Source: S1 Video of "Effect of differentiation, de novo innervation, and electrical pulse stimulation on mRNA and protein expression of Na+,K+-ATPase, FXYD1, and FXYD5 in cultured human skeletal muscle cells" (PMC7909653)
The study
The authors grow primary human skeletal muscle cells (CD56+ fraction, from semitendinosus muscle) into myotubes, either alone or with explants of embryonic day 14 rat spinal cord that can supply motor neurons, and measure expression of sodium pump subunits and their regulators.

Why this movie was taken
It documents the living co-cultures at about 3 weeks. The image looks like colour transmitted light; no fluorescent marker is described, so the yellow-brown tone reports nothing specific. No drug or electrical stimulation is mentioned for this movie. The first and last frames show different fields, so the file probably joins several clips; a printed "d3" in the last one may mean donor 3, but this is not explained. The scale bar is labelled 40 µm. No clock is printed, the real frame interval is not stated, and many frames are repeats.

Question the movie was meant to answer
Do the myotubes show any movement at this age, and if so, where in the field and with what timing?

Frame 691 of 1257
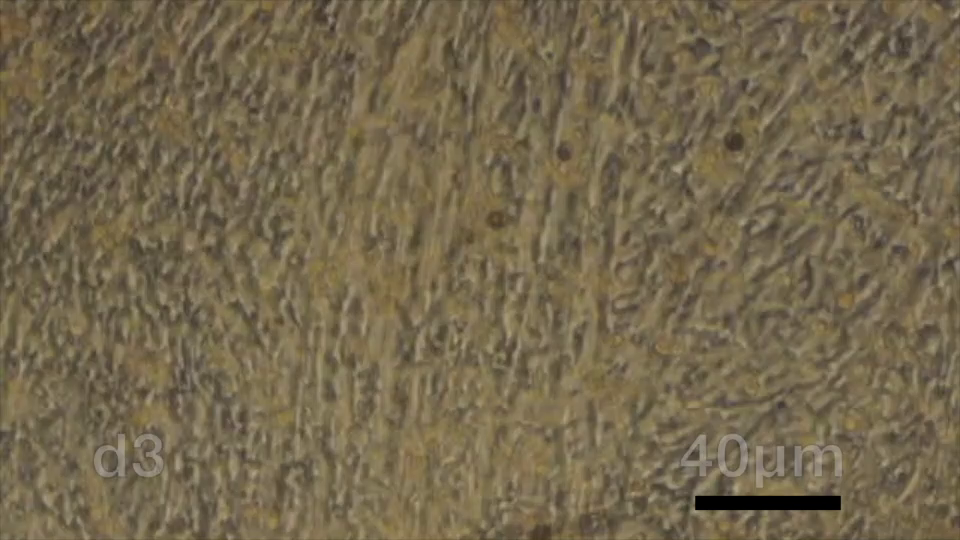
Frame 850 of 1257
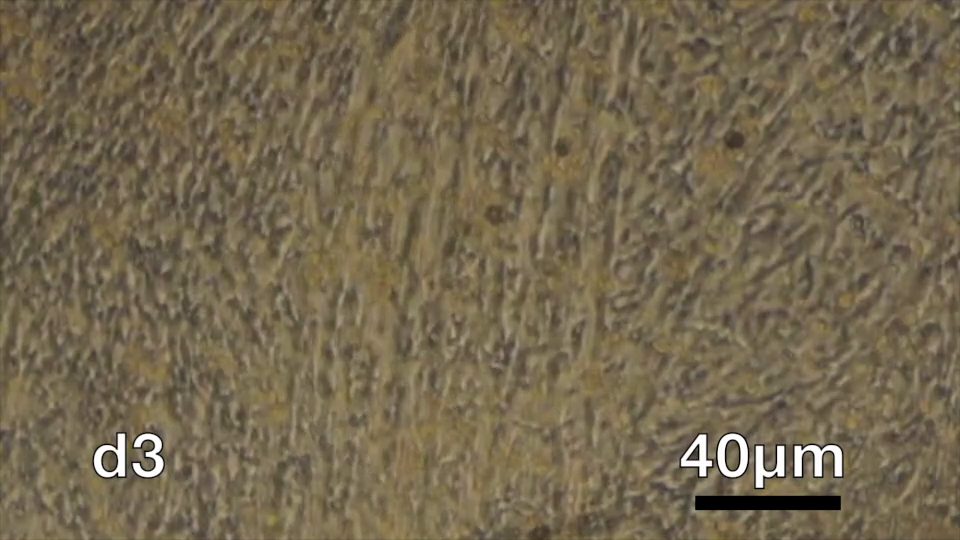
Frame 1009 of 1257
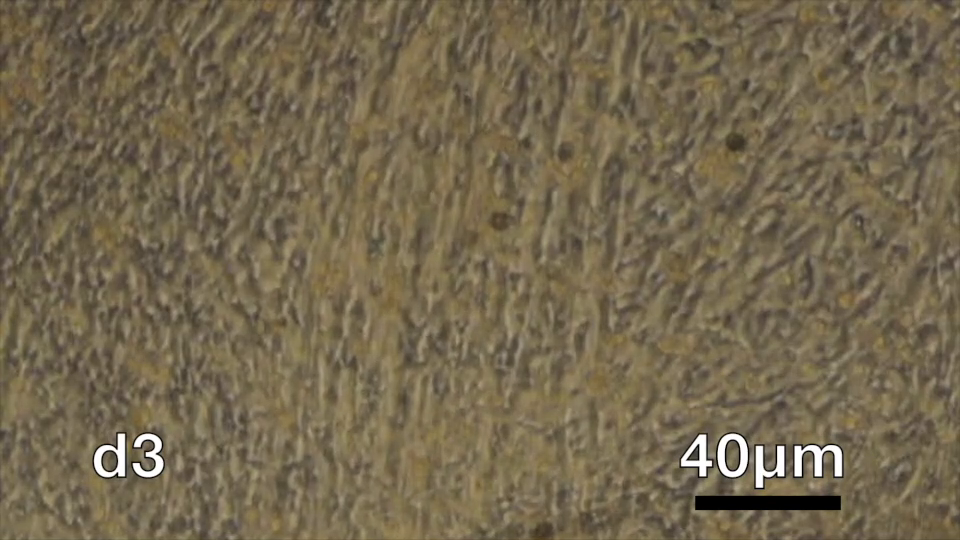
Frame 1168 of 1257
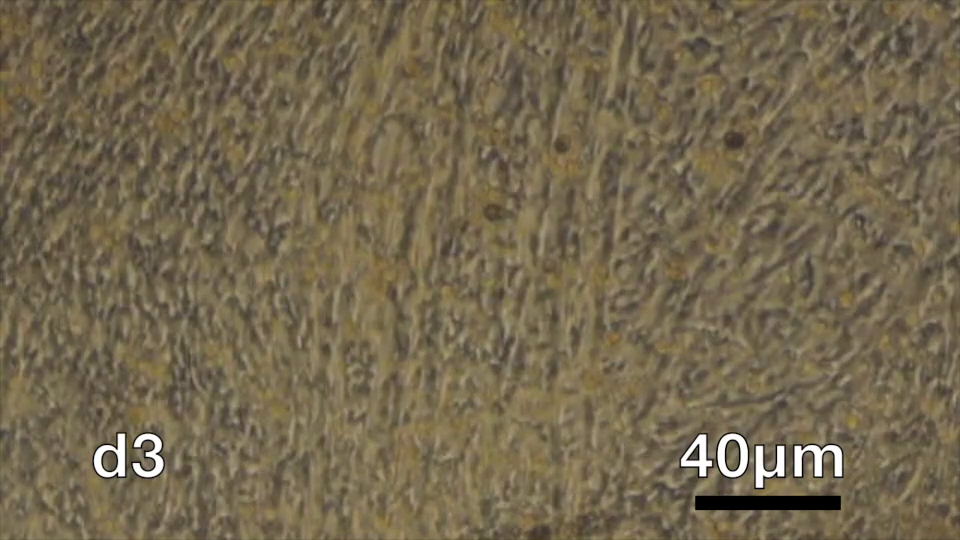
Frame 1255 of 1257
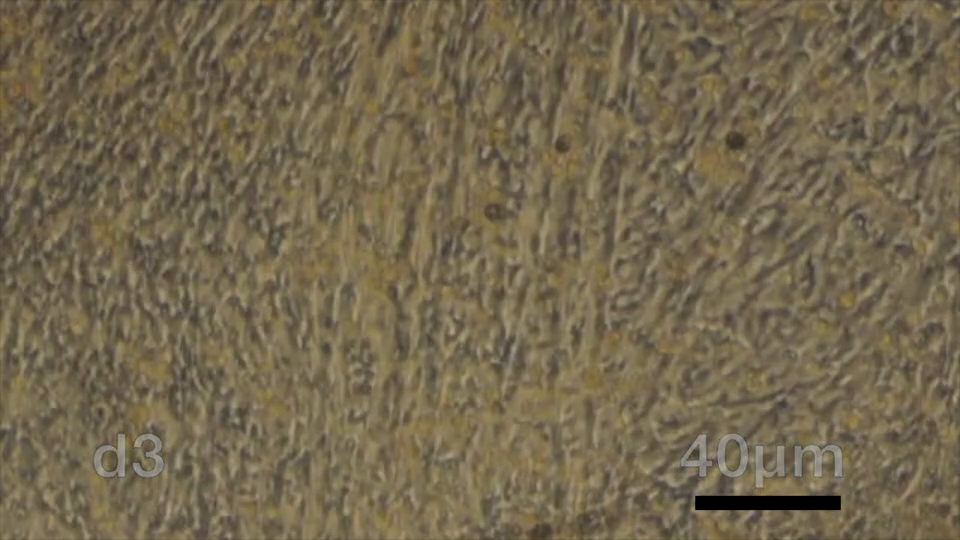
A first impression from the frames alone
Two groups of myotubes in one layer contract with separate timing, and one finally twitches alone. Seen: central strands move about 5–6 µm per pull. The dark body among the splayed cells moves only about 0.5 µm in many pulls but 1.5–2 µm in roughly ten others, although the central pulls are of similar size. Around frame 1246 the flank moves about 1.5 µm while the centre moves no more than about 0.3 µm. Passive drag should scale with the central pull and cannot explain a solo flank twitch. Inference: the flank has its own excitable myotubes with a partly independent trigger. Established: contracting units with their own frequency are described in these co-cultures [PMC6151842]. The cause here, separate motor axons or intrinsic activity, is unknown.

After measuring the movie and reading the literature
Neighbouring lab-grown muscle strands twitch as separate units
In one dish of human muscle cells grown with rat spinal cord, a second strand joined 12 of 26 twitches of its neighbour and twitched without it twice, so it behaves as a separate contracting unit of a kind already described for these cultures.

What is untested comes first. The movie has no axon label, calcium signal, blocker or aneural control, so what triggers the twitches cannot be decided from it.

What is seen: in the third clip a broad band of parallel strands pulls about 3-6 um at a time. Beside it, at the border of the splayed cells, a narrow oblique band carries a dark body. This second band joins 12 of 26 central pulls, moving the body about 1.7-2.2 um; in the other 14 the body moves about 0.3-0.6 um, apart from one reading on the tail of an earlier twitch. Twice in 13 flank onsets it twitches without the centre: at 1246, as the reader reported (1.5 um against at most 0.1 um), and at about 760, which the reader missed. At 1180 it leads.

Subtracting the central-only pattern leaves the solo pattern in 9 of the 12 joined pulls (r 0.85-0.97). Three fit poorly, two of them starting from a flank already partly contracted. In all 14 unjoined pulls the leftover is small. Joined central pulls are slightly larger on average (p=0.048), which is some evidence against full independence, but flank rise does not follow central size (rho 0.08). Drag, jolt and editing do not explain the solos.

The second clip also contains separate units: its left strand twitches without the other two in 2 of 4 onsets. The first clip cannot be divided.

The reader's words need narrowing. The mover is the border band, not the splayed cells at large. It leaves the field at both ends and shows little shortening inside, so the contracting part may lie outside. Timing in this field is partly shared: 11 of 13 flank onsets fall within 3 frames of a central onset (p=0.004-0.01). That result weakens with a wider window (p up to 0.15), joining is concentrated in the second half, and in the second clip coincidence is at chance. I therefore claim linked timing for this field only, and a common spinal drive remains a guess.

The source paper says only that the cultures contract; the six figures with co-cultures plot expression, not movement. The nearest paper I opened, the same group's review PMC6151842, already defines contracting units as groups that contract together at a frequency different from other units. What remains new is a set of per-event counts for one field. Imaging calcium with and without tubocurarine and staining axons would test the trigger.

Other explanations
1. Passive drag as the full account: about 3%. For: small flank movement in 'off' pulls, and joined pulls slightly larger on average. Against: no tracking of central size (rho 0.08) and 2 flank-alone twitches.
2. Stage shift, jolt or focus change at 1246: about 1%. For: fields shift by <=0.1-0.2 um overall. Against: localised band peaking at 1.6 um, decaying over four kept frames, same pattern as joined pulls.
3. Splice or loop: about 1%. Distant frames never match like neighbours (3.28 v 1.66).
4. Shortening centred outside the field: about 35%. For: the band leaves the field at both ends and shows little shortening inside. It changes the place, and would still be a second source. Untested.
5. Intrinsic flank activity without nerve: about 20%. For: chance-level coincidence in d2, and no blocker test. Against: human myotubes rarely contract without nerve.
6. One motor neuron with unreliable transmission: about 25% as a contributor. For: 14 of 26 pulls lack the flank. Against: 2 flank-alone twitches need the central branch to fail too.
7. Spread of contraction from centre to flank: about 7%. Against: 2 solos, the flank lead at 1180, and a right-edge stripe that moves with the centre (1.6-3.9 px) in the 5 off pulls read while the flank between stays at 0.9-2.2 px.

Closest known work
PMC6151842 (opened; same group and model): defines a contracting unit as a distinct group of myotubes contracting simultaneously at a frequency different from other units, with number reaching a plateau by day 17; also cites asynchronous contractions made rhythmic by inhibitory blockers in rat-rat cultures. Same: separate units. Left as new: only per-event numbers for one field (12 of 26 joined, 2 of 13 alone, 11 of 13 coincident); not found in the passages I read.
PMC7599749 (opened): human myoblast-rat cord cultures contract as one unified network; differs in reporting synchrony.
PMC10496371 (opened): separate motor neurons drive different groups of myotubes; neurons are marked there, cell types differ.
PMC8087923, PMC7190368: opening lines only.

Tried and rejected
Shared drive as a general feature: dropped, since d2 pairs are at chance (L-M 2 of 4, L-R 0 of 4, R-M 2 of 8). Counting by peak (13 of 26): replaced by onset counting (12 of 26). In a check I typed the onset lists from a check by hand and moved 1183 to 1180; the rule-based rerun gives the same 11 of 13. Superposition was first shown on 3 chosen joined pulls; on all 12 it holds in 9. Principal components mixed sources with drift. Refractoriness: no difference in preceding interval (p=0.96). Looped footage: none. d1: not divisible. Two literature searches found nothing closer. Real time is unknown, so no frequencies are given.

